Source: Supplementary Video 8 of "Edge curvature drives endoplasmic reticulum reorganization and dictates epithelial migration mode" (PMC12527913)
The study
The authors grow MDCK (canine kidney) epithelial cells around PDMS stencils of defined shape, lift the stencils off so that the cells migrate into the gaps, and compare the inside of cells at outward-curving (convex) and inward-curving (concave) gap edges.

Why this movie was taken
It is a super-resolution live view of the endoplasmic reticulum (ER) in a cell migrating at a concave edge. The cells express LifeAct (actin marker) and were transfected with mApple-Sec61β (general ER marker). The frames show one panel in a false-colour scale, apparently ER signal from dark/teal (low) through purple and orange to white (high); no separate LifeAct channel is evident. No drug treatment is stated. Spinning-disk SoRa imaging, 100× oil objective with 2.8× extra magnification, deconvolved. One frame every 3 min; the printed clock runs from 00 to 90 min. Time since stencil removal is not stated. No scale bar, edge line or migration arrow is visible in the two frames seen.

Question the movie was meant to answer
How are the form and position of the ER arranged in a cell at a concave gap edge, and do they change over time?

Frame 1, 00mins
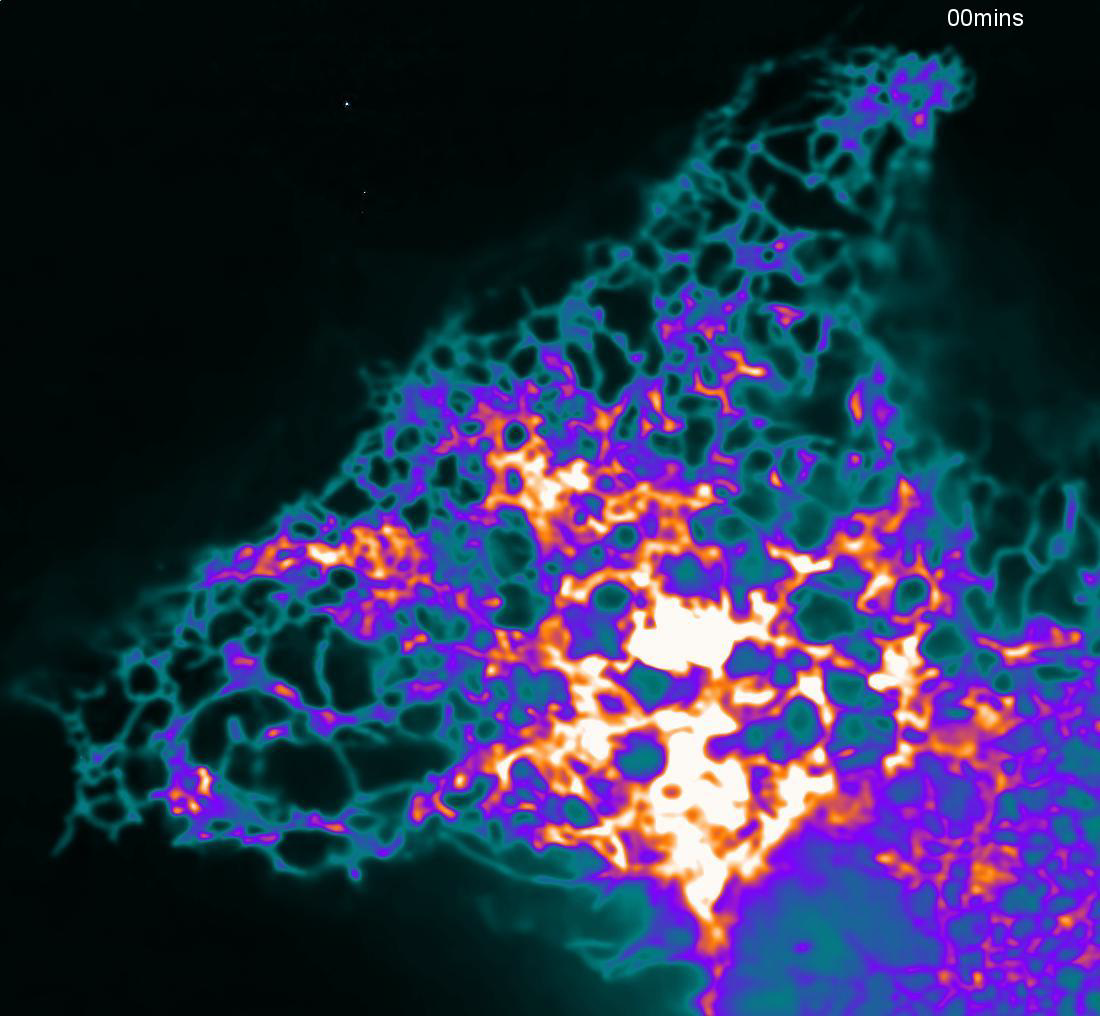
This MDCK cell spreads one continuous ER membrane system through its cytoplasm: flat sheets and the nuclear envelope, joined to tubules that meet at three-way junctions. In animal cells generally, sheet- and tubule-shaping proteins set that balance, while microtubules and their motors pull and anchor the network and actomyosin can also restrain or move it. At a concave gap edge, other epithelial work finds that a contractile actin cable often dominates over lamellipodial crawling, so the movie asks whether the ER takes a particular form and position there, and keeps it.

At the start, Sec61β shows a graded network. The smooth, dimmer area low in the cell is probably the nucleus, and the strongest signal lies beside it, where membrane forms thick, merged patches consistent with sheets or tightly packed tubules; cell thickness could add to this. Toward the signal-free side, probably the gap, the membrane thins into small polygons ending in a narrow tubular fringe, although dense patches reach close behind it. Two corner extensions hold mostly tubules, with wide meshes in one. Rounded openings within the dense ER probably mark other organelles or vacuoles. Actin is not shown, so a cable cannot be confirmed, and one frame cannot show movement.

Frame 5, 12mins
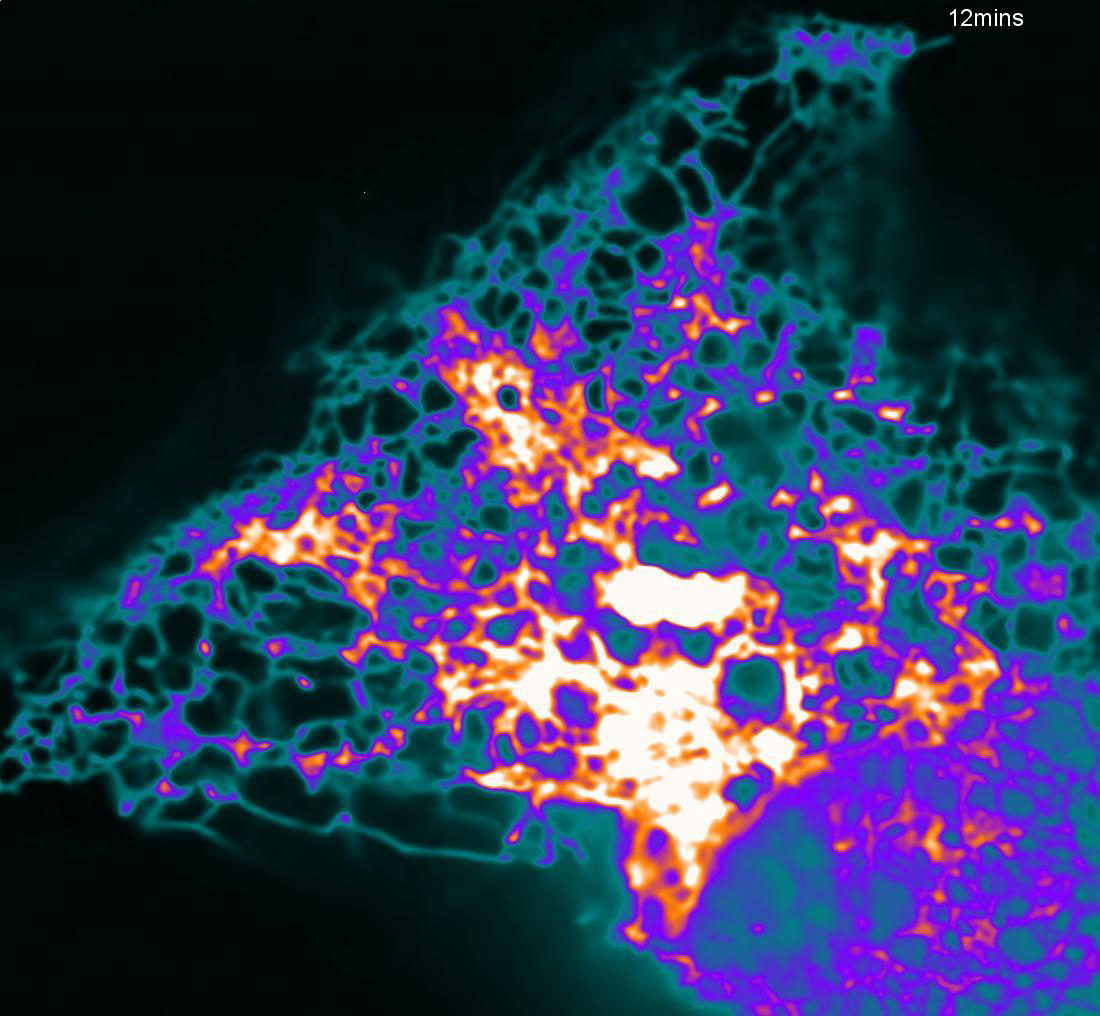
The cell carries its ER forward as one connected system: the peripheral mesh, the dense patches behind it and the probable nucleus all shift toward the gap in step, so the ER's broad position in the cell holds. Most of this shift comes as a single step of the whole image between 6 and 9 min, so stage movement probably contributes alongside migration. Faint, ragged, ER-free protrusions reach beyond the tubular fringe, so the margin may still be crawling in places despite its concave shape.

Beneath that stability, the tubules turn over quickly. In the corner nearest the field's edge, which also lies on the gap margin, large meshes are split, merged and redrawn within minutes, and by 12 min a long tubule runs along that corner's gap-free flank. In other mammalian cells, motor-driven tubule growth and tension-driven junction sliding set this turnover (PMC11494354), and probably do here.

The dense patches last longer. One near the edge keeps its ringed opening throughout, supporting an enclosed organelle or vacuole, while the patches beside the nucleus merge into a broader mass. That suggests consolidation into sheets or tightly packed tubules, although a thicker cell could also brighten them. Dense ER therefore persists close behind the edge as the cell advances.

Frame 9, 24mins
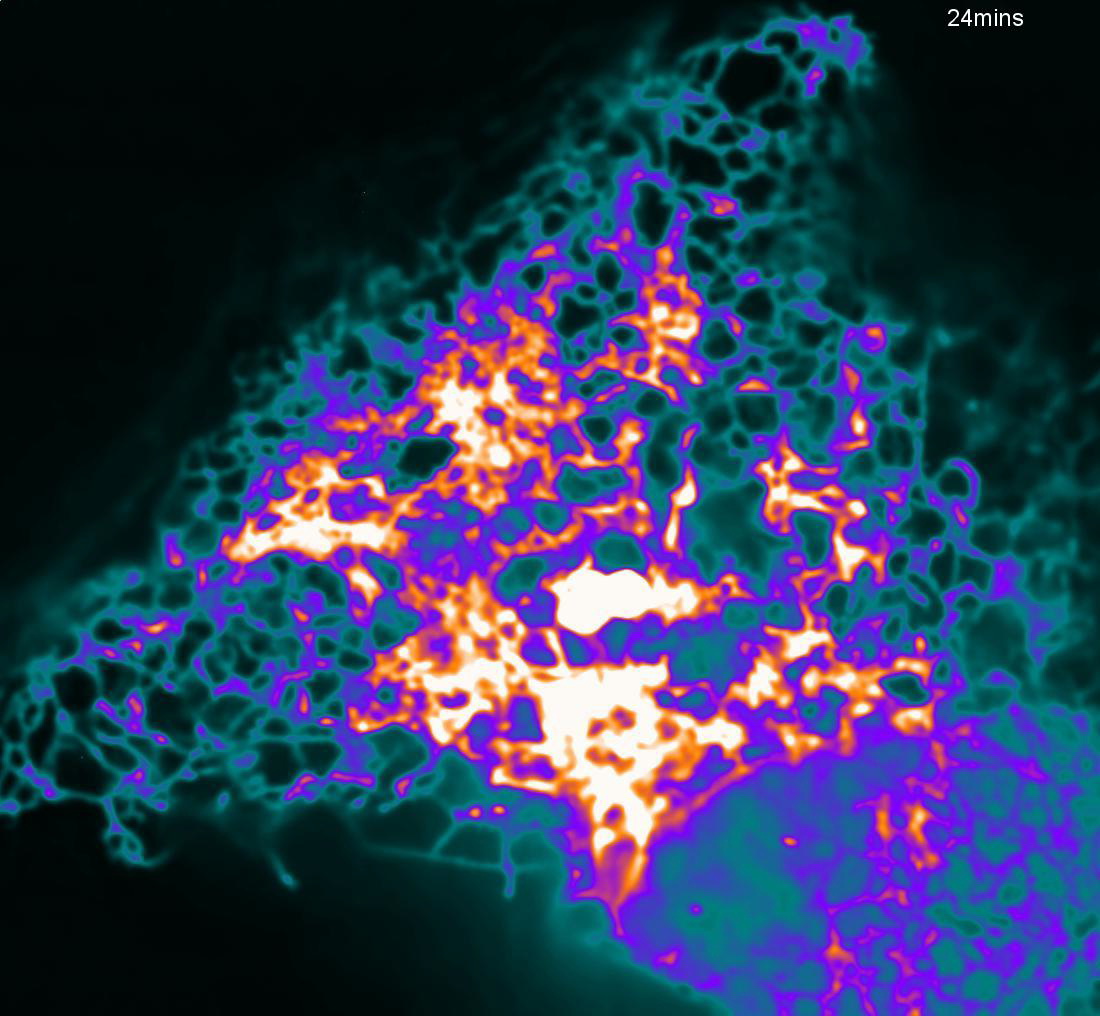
The ER now fills in its open regions while the whole system keeps moving forward with the cell. In the corner nearest the field's edge, new tubules subdivide the wide meshes stepwise until small polygons occupy most of it by 24 min, and the other corner also becomes more finely meshed. Tubule extension and fusion probably drive this; cytoplasm flowing into the corners or a shift in focal plane could contribute. Along the gap-free flank, the long tubule gives way to shorter segments, some ending freely, as expected of a margin being remodelled or withdrawn.

Dense ER stays close behind the edge, and its patches there broaden and link up. The mass beside the nucleus instead becomes more perforated, so its earlier merging was not lasting consolidation. The edge patch's ringed opening also becomes indistinct, weakening my organelle reading. The compact, intense body ahead of the nucleus persists and may be stacked ER, possibly promoted by Sec61β overexpression.

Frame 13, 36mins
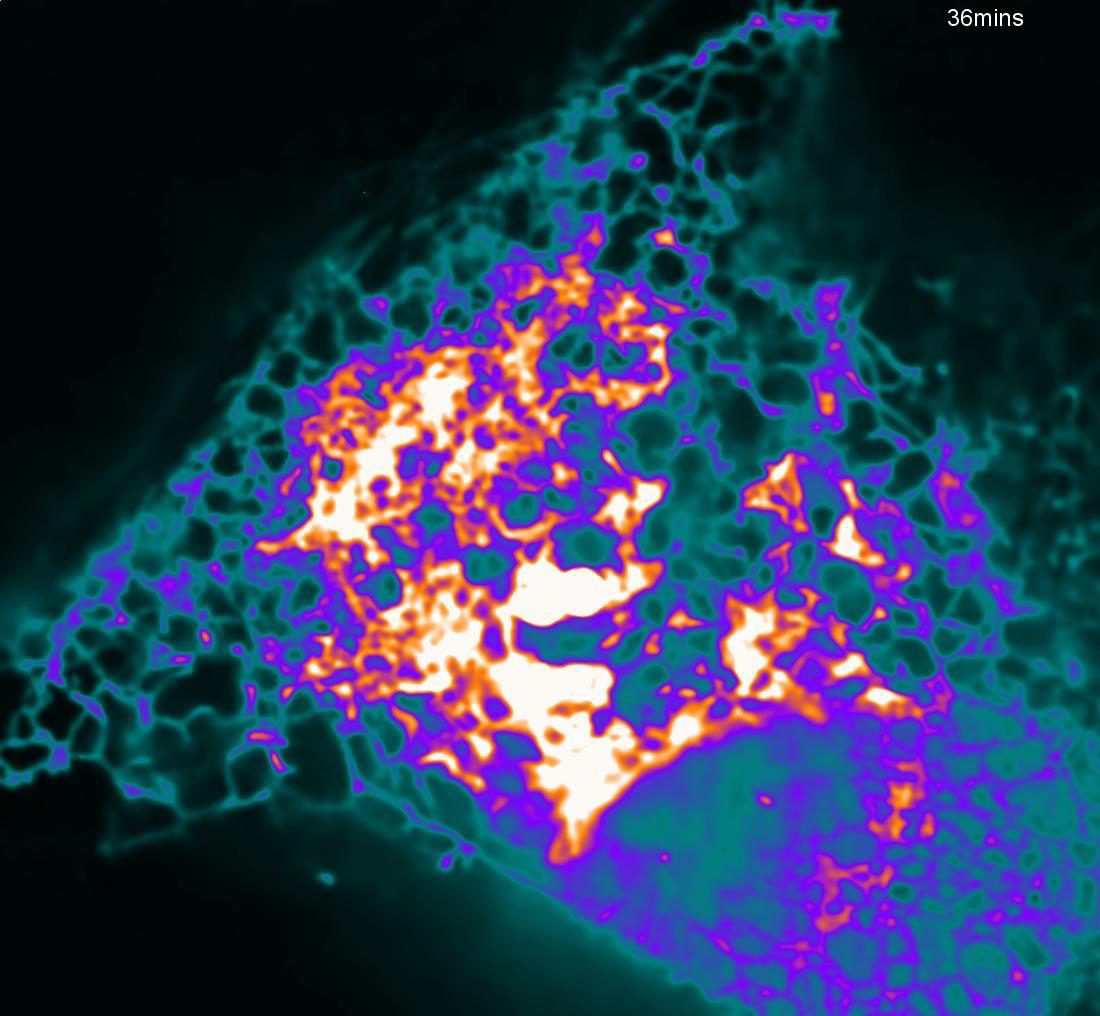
The cell gathers its dense ER into a more compact mass between the nucleus and the gap edge. The dense patch nearest the field-edge corner moves steadily inward while the nucleus advances. It joins its neighbour, closing the opening between them and forming a nearly continuous band behind the peripheral mesh. These opposing movements cannot be explained by stage drift alone; microtubule motors or contractile actin flow may be drawing ER inward.

Membrane beside the nucleus also regains a more solid form, consistent with reversible packing of sheets or tubules, though thickness may contribute. The intense body persists.

The field-edge corner reopens into wide meshes, so its earlier infilling was temporary. A more continuous tubule line returns along its gap-free flank. The opposite corner narrows, leaving elongated tubules as its inner flank draws in, suggesting local retraction. Faint streaks ahead of the ER could be actin bleed-through, but do not establish a cable.

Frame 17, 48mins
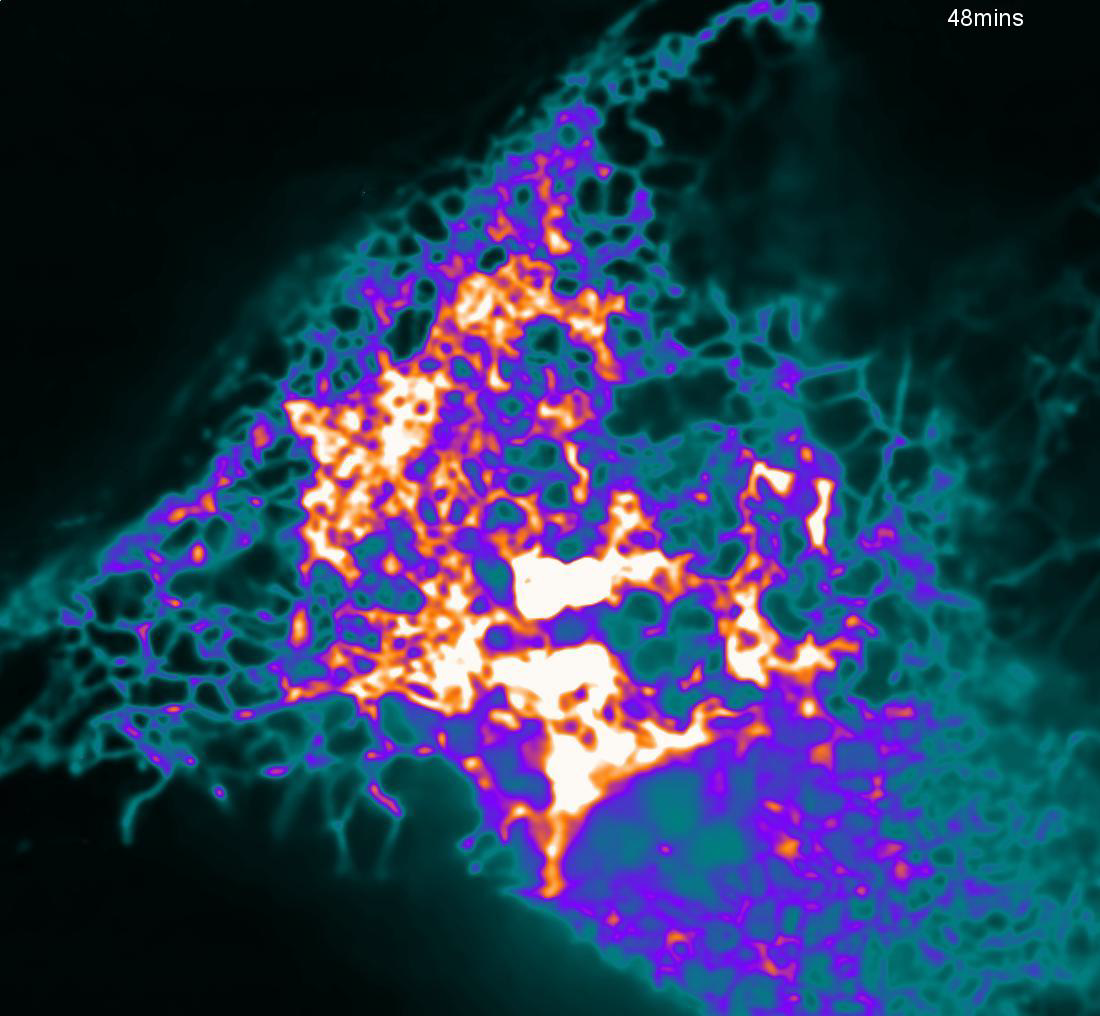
The cell keeps its dense ER between nucleus and edge but loosens it, so the compact band of 36 min was another transient state. The band's main patch becomes more perforated, while a separate dense patch sits farther toward the opposite corner, where the network thickens along the gap side. That corner's inner flank keeps withdrawing, so narrowing may crowd membrane there, alongside any active transport. The nucleus and gap edge barely advance, which suggests that this rearrangement does not require steady forward migration.

The ER also draws in from the far side of the cell, beside the nucleus: its bright network reached about a third less far beyond the intense body by 48 min, and a dimmer, blurred network occupies the ground beyond. The cell is probably narrowing there, with a neighbour's ER or a thinner, out-of-focus part of this cell beyond it.

In the field-edge corner, the ER again fills wide meshes with smaller ones. A long tubule bounds its gap-free flank at 45 min; by 48 min it is gone, leaving several free-ended tubules pointing outward. Local breakage or retraction probably exposed these branches, although microtubule-guided extension could contribute.

The intense body persists. The neighbouring membrane stays dense and extends rearward along the nuclear flank.

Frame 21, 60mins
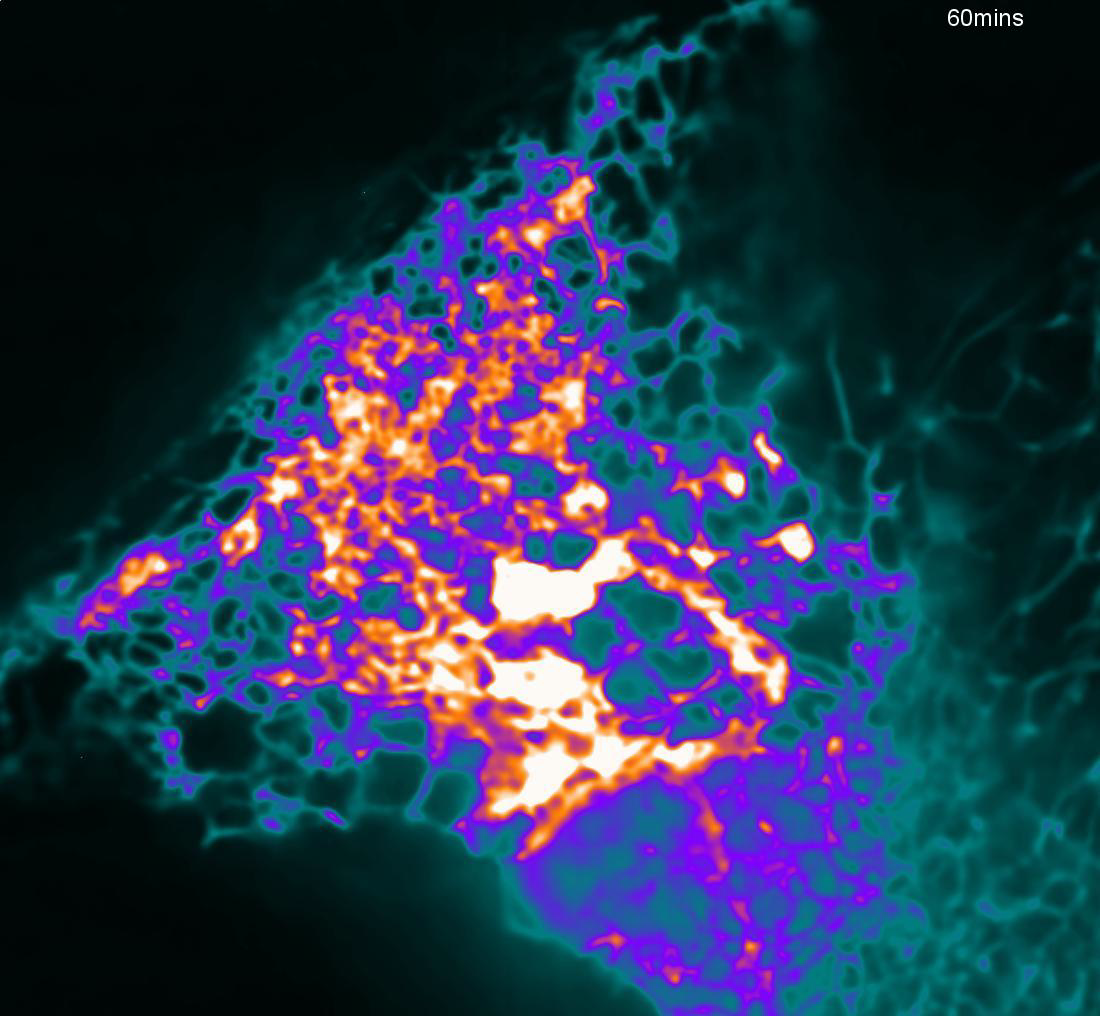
The cell spreads its edge ER into one broader, more perforated network, while keeping it between nucleus and gap. The two dense patches separated at 48 min link up by 57 min, and their brightest areas thin out, while a dense strand lines the gap side of the field-edge corner. Redistribution with sheet-to-mesh conversion probably explains this, although focal change could add to it. Midway along the edge, dense ER comes closer to the margin at 54 min but has largely fallen back by 60 min. A tubular fringe therefore remains in front of it, and the edge itself still barely advances.

Beside the nucleus, the rearward extension shortens and membrane gathers along the nuclear front. The intense body holds its shape, and a strand behind it thickens around rounded openings, which probably enclose other organelles or vacuoles.

In the field-edge corner, long tubules bow outward at 51 min, then give way to free ends; by 60 min many have closed into polygons, consistent with fusion. A dim, blurred network also appears behind this corner, either its own out-of-focus ER or a neighbour's. The opposite corner's inner flank keeps retreating, leaving sparser mesh in the part still in view.

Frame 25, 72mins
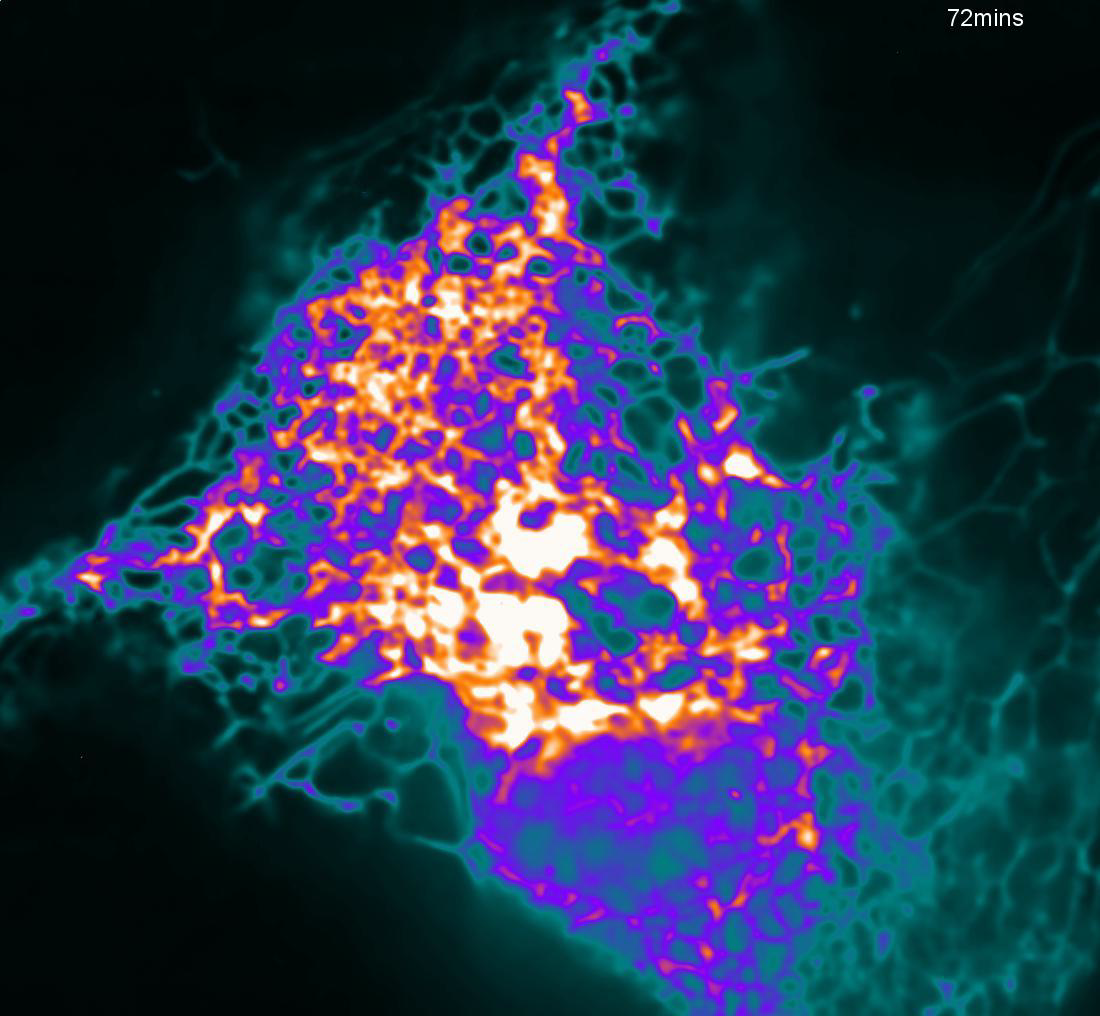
The cell resumes moving its whole ER system toward the gap: the nucleus, the mass ahead of it, the intense body and the margin all advance together after the near-stall since 36 min. The edge ER stays linked as one perforated network, and its dense part shifts toward the opposite corner and enters it as a tapering strand. There a fine polygonal mesh also forms on the gap side, while the inner flank straightens, suggesting local advance on one side and withdrawal on the other. Small pointed protrusions also form on the gap margin at 66 to 72 min, so any cable here does not fully suppress protrusion.

The field-edge corner loses ER from its gap-free flank. Its polygons give way to long outward-bowed tubules by 63 min, then free-ended branches, and by 72 min sparse large loops and nearly parallel tubules. Retraction with renewed fusion fits this; tension could align the tubules. The dense lining on this corner's gap side also breaks up.

The intense body develops an indentation and loses its side arm, so it is remodelled rather than fixed in shape, weakening the rigid stacked-ER reading.

